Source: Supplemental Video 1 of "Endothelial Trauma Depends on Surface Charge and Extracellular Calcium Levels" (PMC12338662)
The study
The authors expose endothelial cells, in culture and in surgically opened mouse arteries, to histones (proteins released into blood in trauma and sepsis), and examine calcium signals, the plasma membrane and cell survival.

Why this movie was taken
It is part of the first calcium imaging experiments. A mesenteric artery from an adult male wild-type C57BL/6J mouse was cut open, pinned flat with the endothelium facing up and loaded with the calcium indicator Cal-520 (brighter when calcium rises). Left panel (grey outline): baseline. Right panel (red outline): histones, 50 µg/mL. Each field is drawn as a tilted plane. A computed 3D coloured map of cumulative calcium oscillations is overlaid on a greyscale image of the same field, which the caption links to the maximal response to ionomycin (positive control). It is a processed display, not raw fluorescence; the colour and height scales are not given. Scale bar 30 µm. The printed clock runs from 0 to about 3 min 12.6 s; the caption mentions a 5 min period.

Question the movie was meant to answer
Does endothelial calcium activity differ between baseline and histone exposure, and if so, where and when?

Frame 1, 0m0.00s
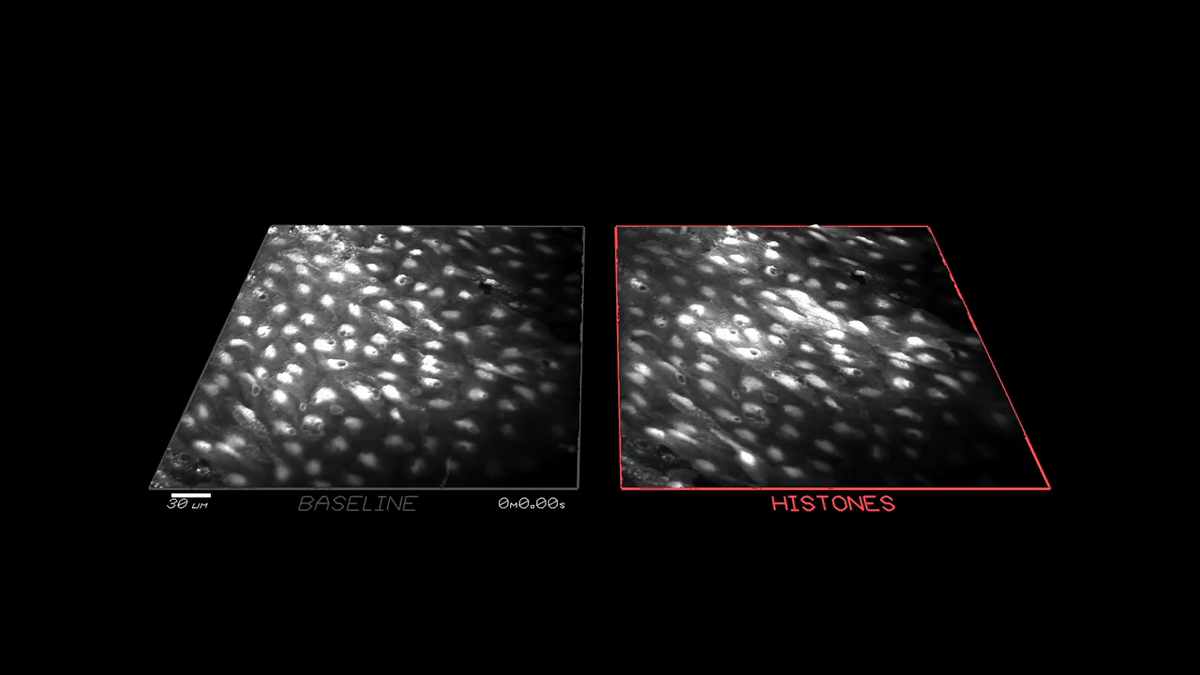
The system is the endothelium of a mouse mesenteric artery, a single sheet of flat cells lining the lumen. In arteries generally, these cells use calcium as a working signal: IP3 releases it from the endoplasmic reticulum, channels in the plasma membrane admit more, and pumps restore the low resting level. The resulting local pulses and waves drive nitric oxide production and hyperpolarisation that relax the underlying muscle. The experiment asks whether histones, highly basic proteins that bind negatively charged membranes, disturb this activity. They could act through receptors or channels, or by making the membrane leaky; the calcium map alone would not separate these.

The sheet looks largely continuous, with dozens of cells, many elongated along a shared oblique axis, probably that of former blood flow. Each is brightest over an oval centre, probably the nucleus and the thick cell body around it, where more dye lies in the light path. Matching landmarks suggest both panels show the same patch of artery.

No cumulative activity has been drawn in either condition, so both start from zero. The brighter cell clusters in the histone panel cannot be read as an early histone response, because the underlying image is linked to the ionomycin maximum and also reflects dye loading and focus.

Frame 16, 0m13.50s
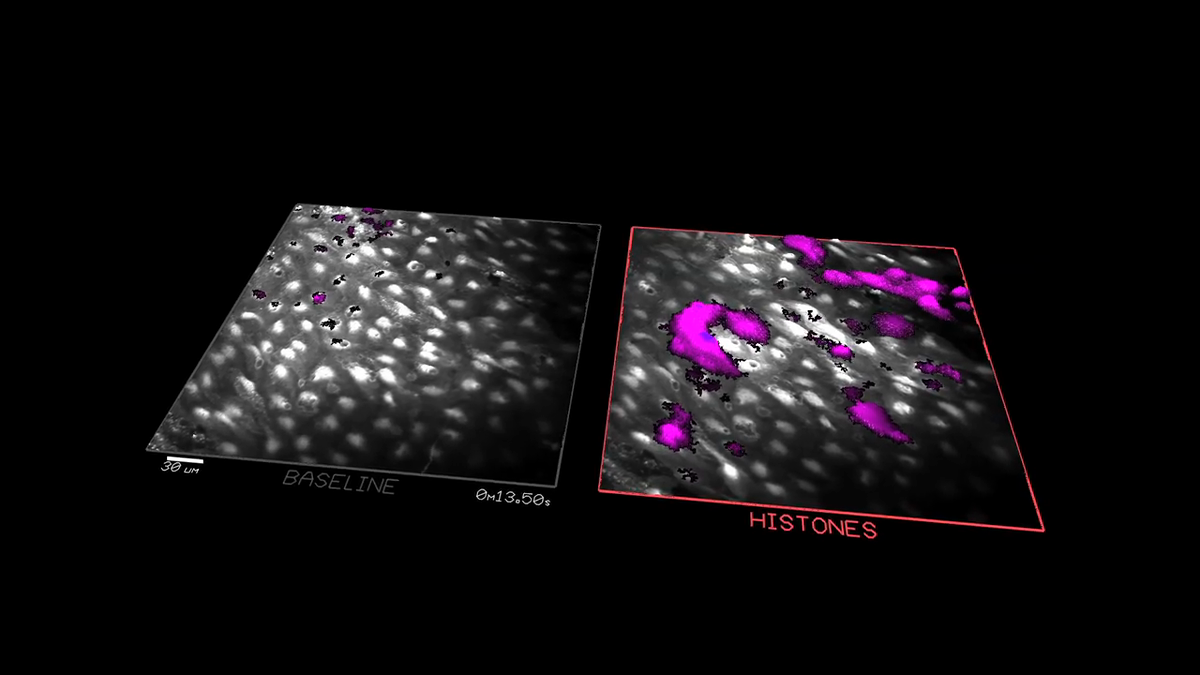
Endothelial calcium activity is now far greater under histones than at baseline, but only in scattered cells. Several separate sites register within 1.8 s, so these cells respond quickly or were already exposed when the clock started; the time of histone addition is not shown.

Two patterns appear. One spindle-shaped patch, about the size of a single cell, gains signal until about 4.5 s and then keeps its outline, suggesting a rise confined to that cell. Elsewhere neighbours join in: three patches fuse into a crescent by about 9 s, and one spot at the far edge lengthens into a multicellular band by 13.5 s. This fits a wave passed on through gap junctions or released ATP, though neighbours could also be responding independently to histones.

Baseline cells add only small, sparse patches, probably ordinary spontaneous activity. Because the map accumulates, lasting signal does not mean calcium stays high, nor does it distinguish signalling from membrane leak.

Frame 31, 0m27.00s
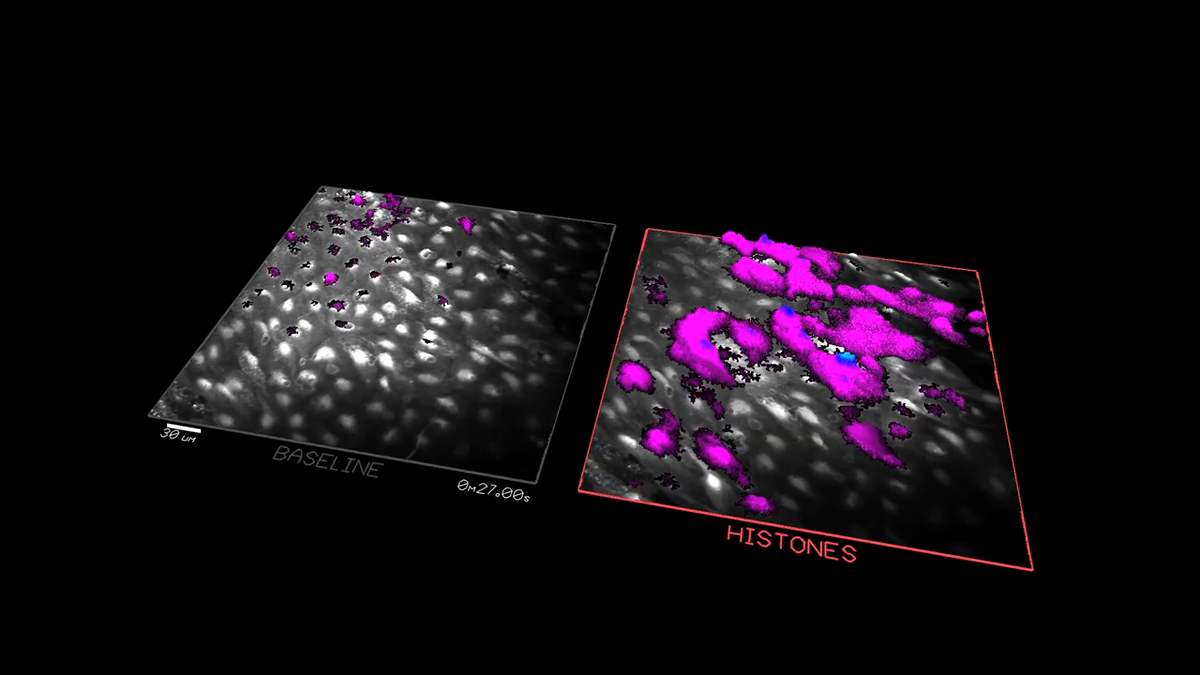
Under histones, calcium activity is now spreading through groups of neighbouring endothelial cells, mostly in bursts. In the middle of the field, activity runs along one flank of a bright cell cluster by 16.2 s, then expands outward and meets a separately growing patch by 22.5 s. A second group near the far edge starts at about 18 s and builds within roughly 5 s, after which growth slows. Spread over several cells in seconds fits regenerative calcium release relayed between cells, still by an unknown route.

Three groups, including the older crescent, curve around bright cells that add little themselves. Those cells may be injured and releasing ATP, or their dye may be too near saturation to register changes.

Other cells join singly, and the earlier crescent and spindle barely enlarge, so activation stays patchy. A few sites have moved to another map level, probably from larger or repeated rises. Baseline cells add only small, separate patches.

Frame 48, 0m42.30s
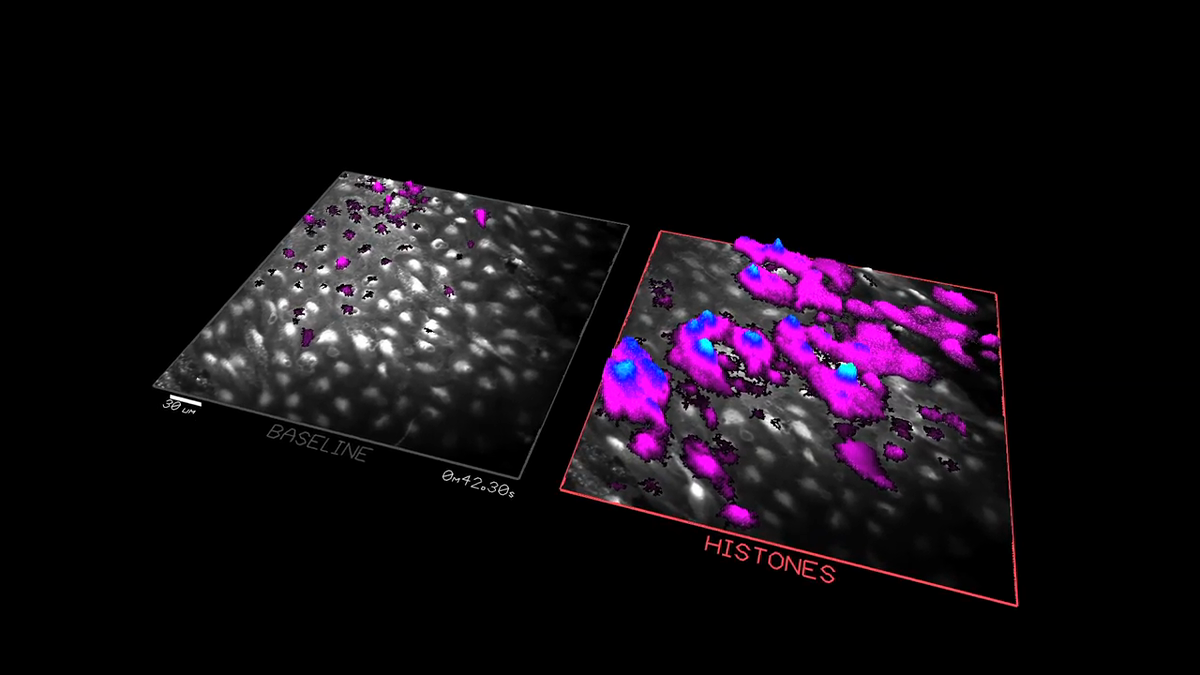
Under histones, the endothelium now does two things: one new group of cells is recruited, and cells already active add further calcium activity. At the edge of the field, a roughly cell-sized site starts enlarging by 29.7 s and joins a neighbouring site by 32.4 s. It becomes a multicellular patch by about 37 s, again fitting a relay from an early-responding cell. Its first site reaches a higher map level before most of its neighbours, which follow between about 37 and 42 s.

The crescent and central group hardly spread, but small foci within them climb one after another, from about 30 to 40 s. These now stand up as peaks, supporting the reading of the new level as more accumulated activity. Those cells are probably oscillating repeatedly or holding calcium high, through store release, entry or membrane leak; the map cannot say which.

Many cells between the groups remain quiet, so sensitivity or histone access probably differs locally. Baseline cells add only a few small patches.

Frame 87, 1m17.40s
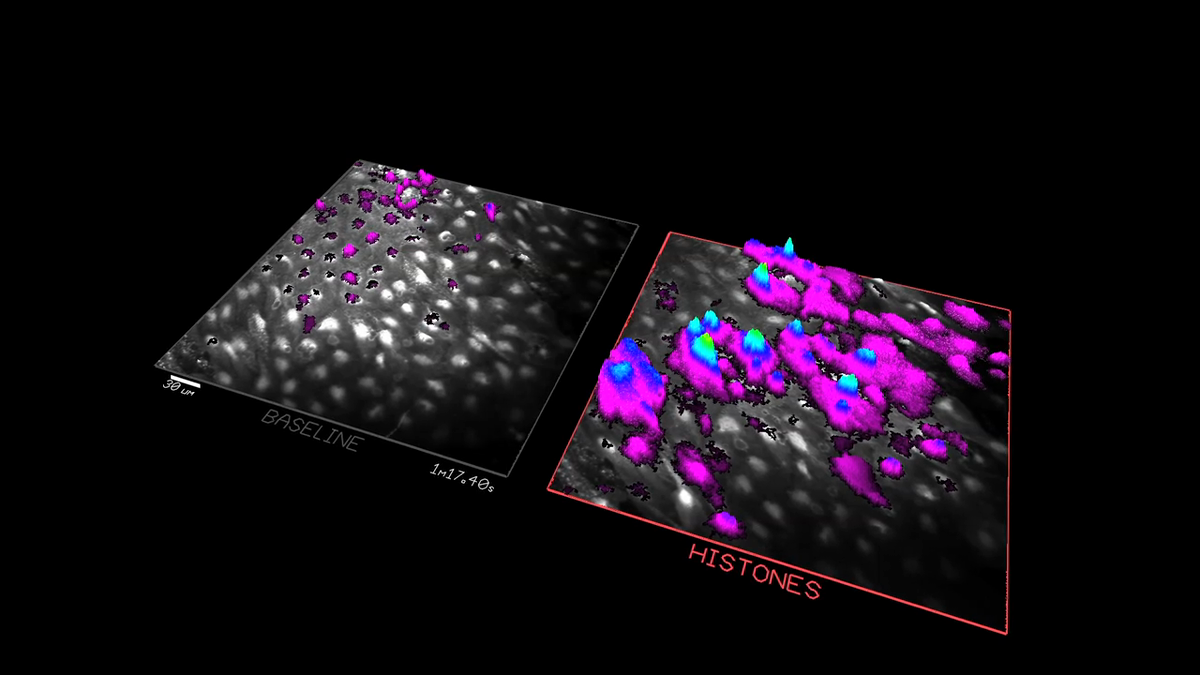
Under histones, the endothelium has largely stopped recruiting new cells, and most added calcium activity comes from small foci in groups already active. The main exception is the central group, which extends along one flank between about 59 and 66 s, so local spread is still possible.

The foci climb in steps and at different times. One in the crescent rises from about 52 to 60 s, roughly 25 s after its previous rise began, then changes little; another across the crescent stays level from about 42 to 70 s, then rises until 77 s, while a focus in the far-edge group makes a smaller rise that starts near 76 s. Steps separated by pauses fit repeated calcium pulses, probably store release and refilling, better than a constant leak, although intermittent membrane damage and repair could look similar. The staggered timing suggests that each focus largely keeps its own rhythm.

The group at the near edge and the spindle-shaped patch barely change; their cells may have recovered, or may hold a steady level this map does not count. Baseline activity remains sparse, with one patch reaching a higher level.

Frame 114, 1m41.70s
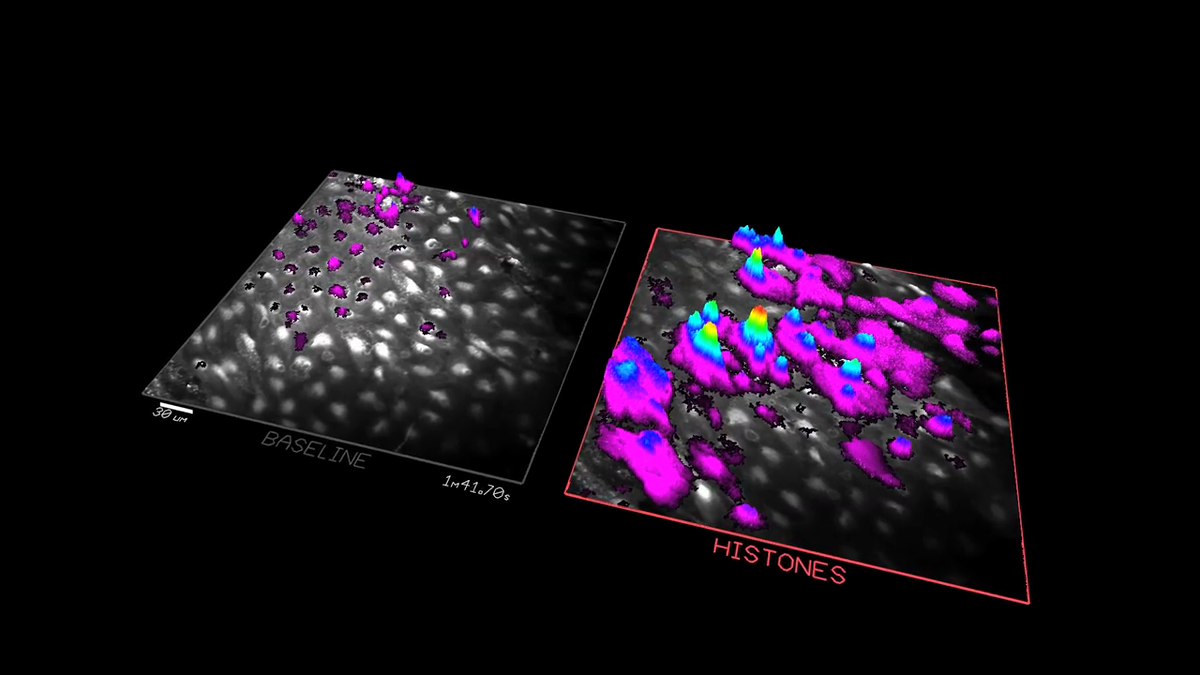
Under histones, the endothelium starts recruiting neighbouring cells again, so the earlier slowdown was a pause. Near the field edge, beside the older near-edge group, a small active site stays little changed until about 90 s, becomes a multicellular patch by 93.6 s and enlarges by 97 s, then almost stops. The original site is first to reach a higher level. This again fits a relay from a primed cell, perhaps once its calcium release crosses a threshold, though slowly arriving histones or growing membrane injury could also explain the delay.

Within the crescent, one focus climbs through successive levels from about 81 to 94 s, then holds. That fits closely spaced pulses or one prolonged rise, making sustained entry or leak harder to exclude. Another crescent focus rises only after 97 s, and far-edge foci rise between 94 and 97 s, so timing remains local. The spindle-shaped patch and many intervening cells add little, and baseline activity stays sparse.

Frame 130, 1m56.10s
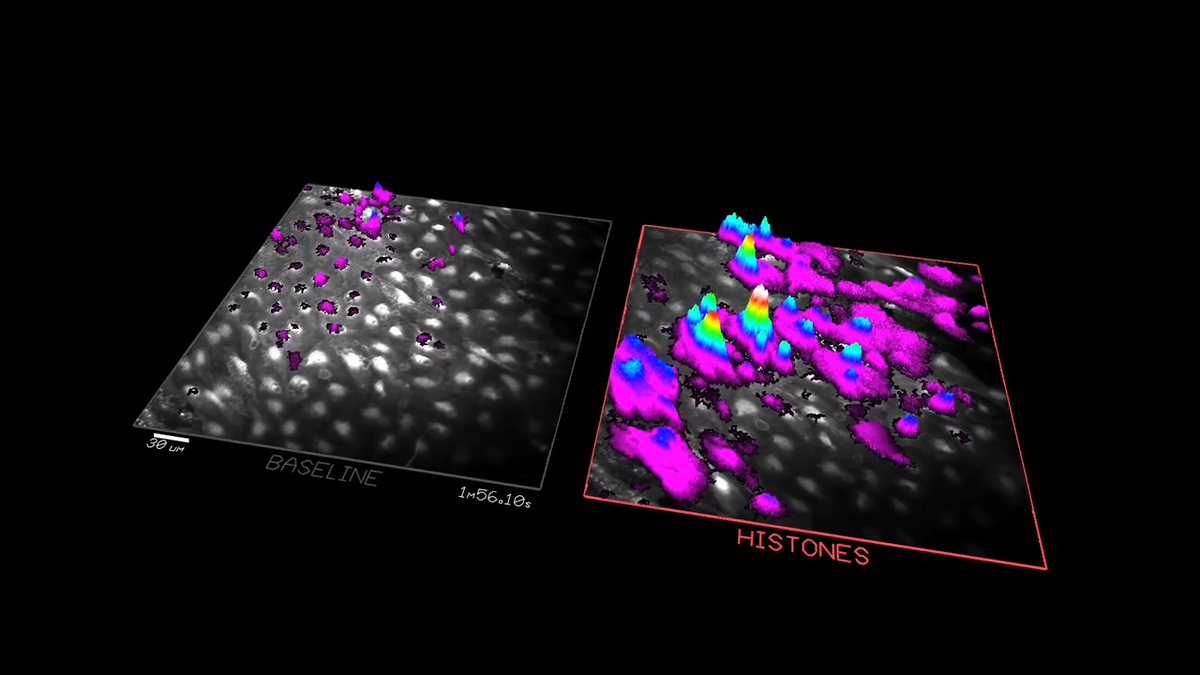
Under histones, the endothelium recruits almost no new cells, and the added calcium activity comes mainly from a few strong sites in groups already active. One crescent focus finishes its climb by about 106 s and then holds. The other, level since about 93 s, starts again near 109 s and becomes the highest site in the field. Its rises have begun near 27, 52, 80 and 109 s, so it is oscillating with a period of 25-30 s. In the far-edge group a tall focus rises from about 109 to 113 s, and beside it a strip roughly one cell long gains from about 113 s and is still climbing at 116 s.

Such even spacing favours a cell's own cycle of calcium release and refilling over an uninterrupted leak; intermittent membrane damage remains possible, but would have to keep time. The overlap with the far-edge rises may be chance, since little activity links them.

The groups' outer borders hold, so even strong activity no longer draws in quiet cells around them. Those cells may be refractory, or gap junctions may have closed, as high calcium can cause elsewhere. The recently enlarged near-edge patch barely changes, and baseline cells add almost nothing.

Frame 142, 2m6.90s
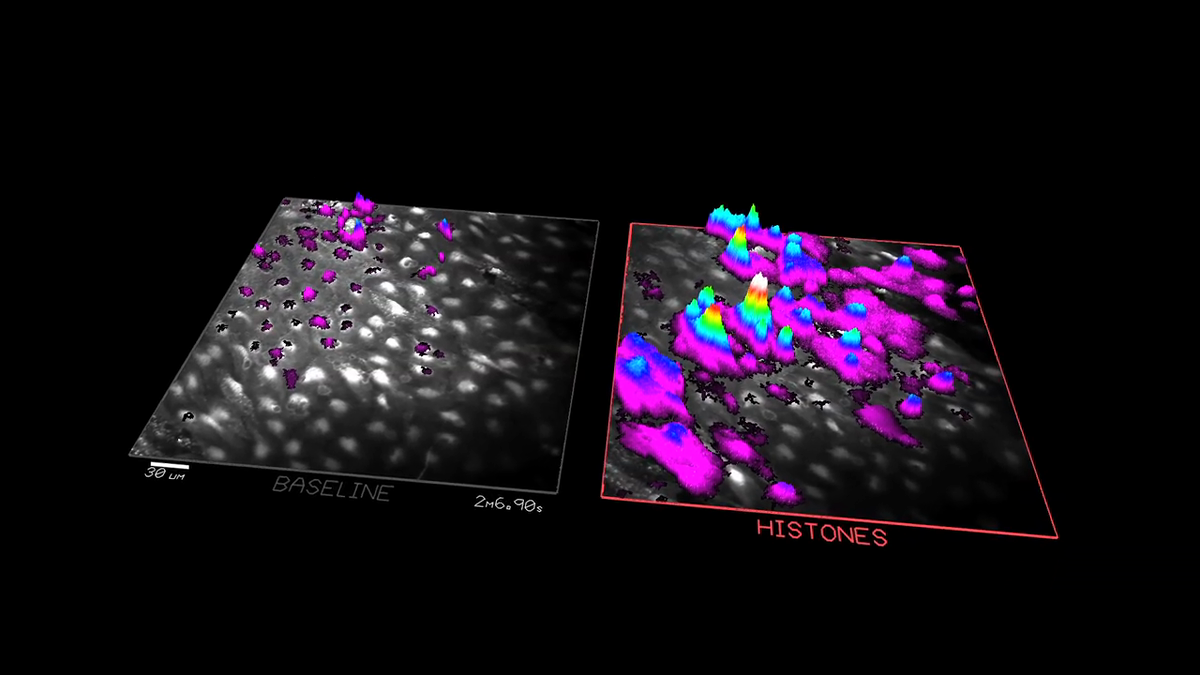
Under histones, the endothelium launches a second round of calcium activity in territory that had already responded. In the far-edge group, a small focus rises from about 118 to 121 s. By 123 s the added activity covers a wider area around it, perhaps one to a few cells, and the starting site is still climbing at 127 s. The group's outer border hardly moves, so this is reactivation rather than recruitment. Spread outward from one focus in a few seconds fits renewed calcium release from refilled stores, within a large cell or relayed to neighbours. A fresh membrane leak could also start this way.

It weakens my suggestion that active groups had become refractory or uncoupled, at least here. The three tall hot spots now nearly plateau, while a small focus beside the tallest steps up after about 123 s and another in the far-edge band rises slightly near 120 s. Activity is thus shifting between sites, each on its own timing. Baseline cells add almost nothing.

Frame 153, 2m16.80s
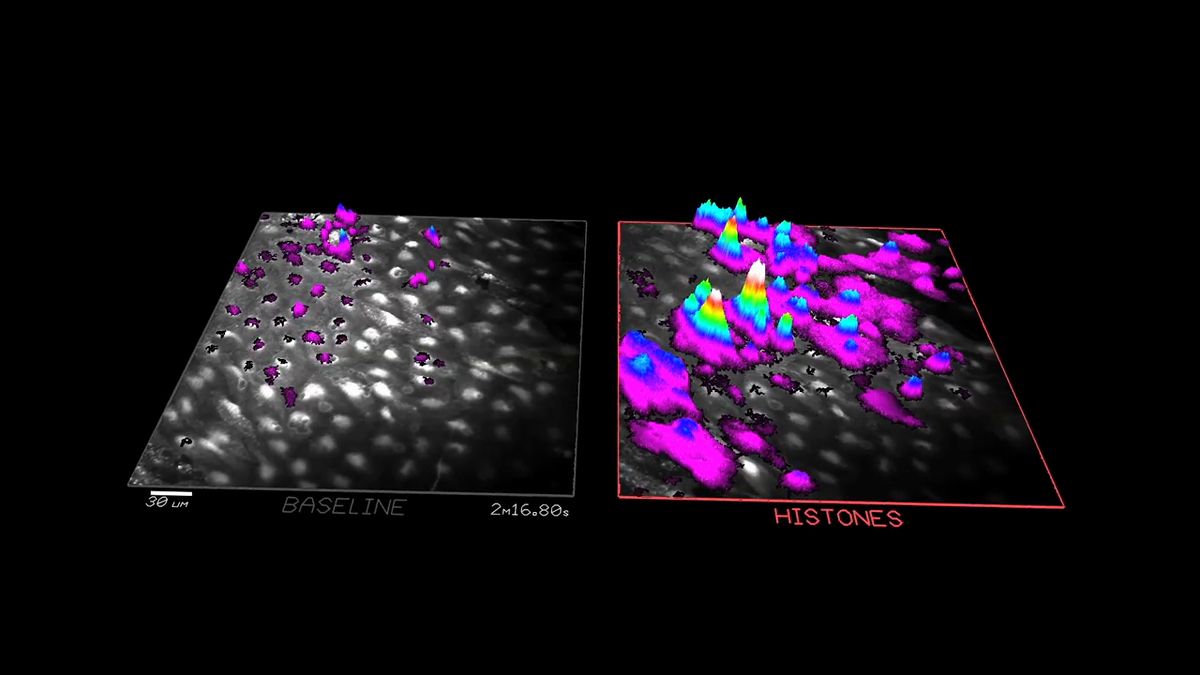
Under histones, the endothelium is mostly quiet again except in the crescent, where both hot spots add calcium activity at their usual intervals. The one level since about 106 s starts up near 132 s and is still climbing at 136.8 s, when it reaches the top map level already held by its tall neighbour. Its rises have begun near 36, 70, 98 and 132 s, roughly every half minute. The taller site makes a smaller step from about 133 to 137 s, some 24 s after its last rise began. Their earlier rises did not line up, so the overlap is probably two separate cycles coinciding.

Restarts this regular fit calcium release and store refilling. In other intact arteries given acetylcholine, a first coordinated wave breaks up into unsynchronised local oscillations, and that response comes from IP3-sensitive stores (PMC4836367). A membrane lesion that reseals and reopens on this schedule seems less likely but is not excluded.

Both rises stay within the existing hot spots and recruit no neighbours. The far-edge hot spot changes little, and the reactivated far-edge area gains only slightly more without widening, so that second round was a brief burst. Group borders hold, many cells between them remain quiet, and baseline cells add almost nothing.

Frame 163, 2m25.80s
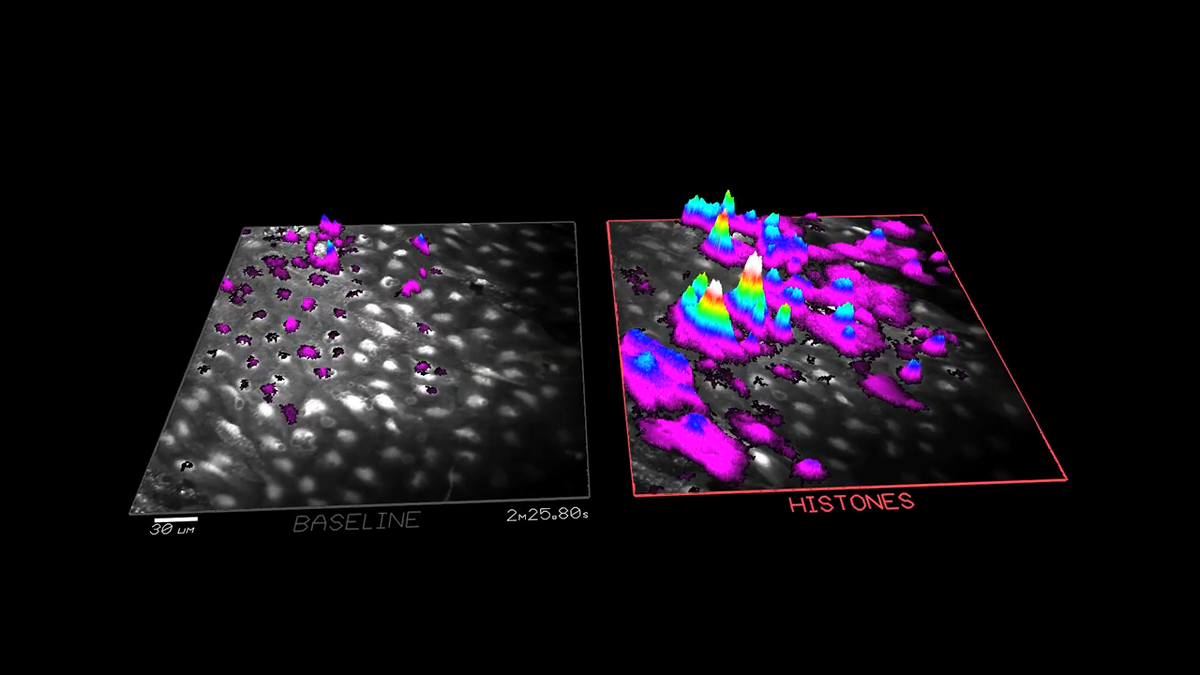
Under histones, the endothelium adds little new calcium activity as both crescent hot spots fall quiet. The one that restarted near 132 s finishes its climb by about 140 s and then holds its level, so this episode lasted about 8 s, close to its earlier ones. A rise that stops so soon fits a discrete calcium release, probably ended by store depletion or closure of release channels while pumps clear the calcium. A membrane lesion that reseals quickly is still possible, and calcium could also remain high and steady without adding to this map.

The tallest site is level from about 137 s, the far-edge hot spot and the reactivated far-edge area gain very little, and no new group of cells is clearly recruited. The crescent sites have paused for about 15 to 28 s between earlier rises, so these few seconds look like an ordinary gap in their cycles and do not show that the cells are exhausted or dead. Baseline cells also add almost nothing, so the difference between conditions persists mainly as activity already accumulated.

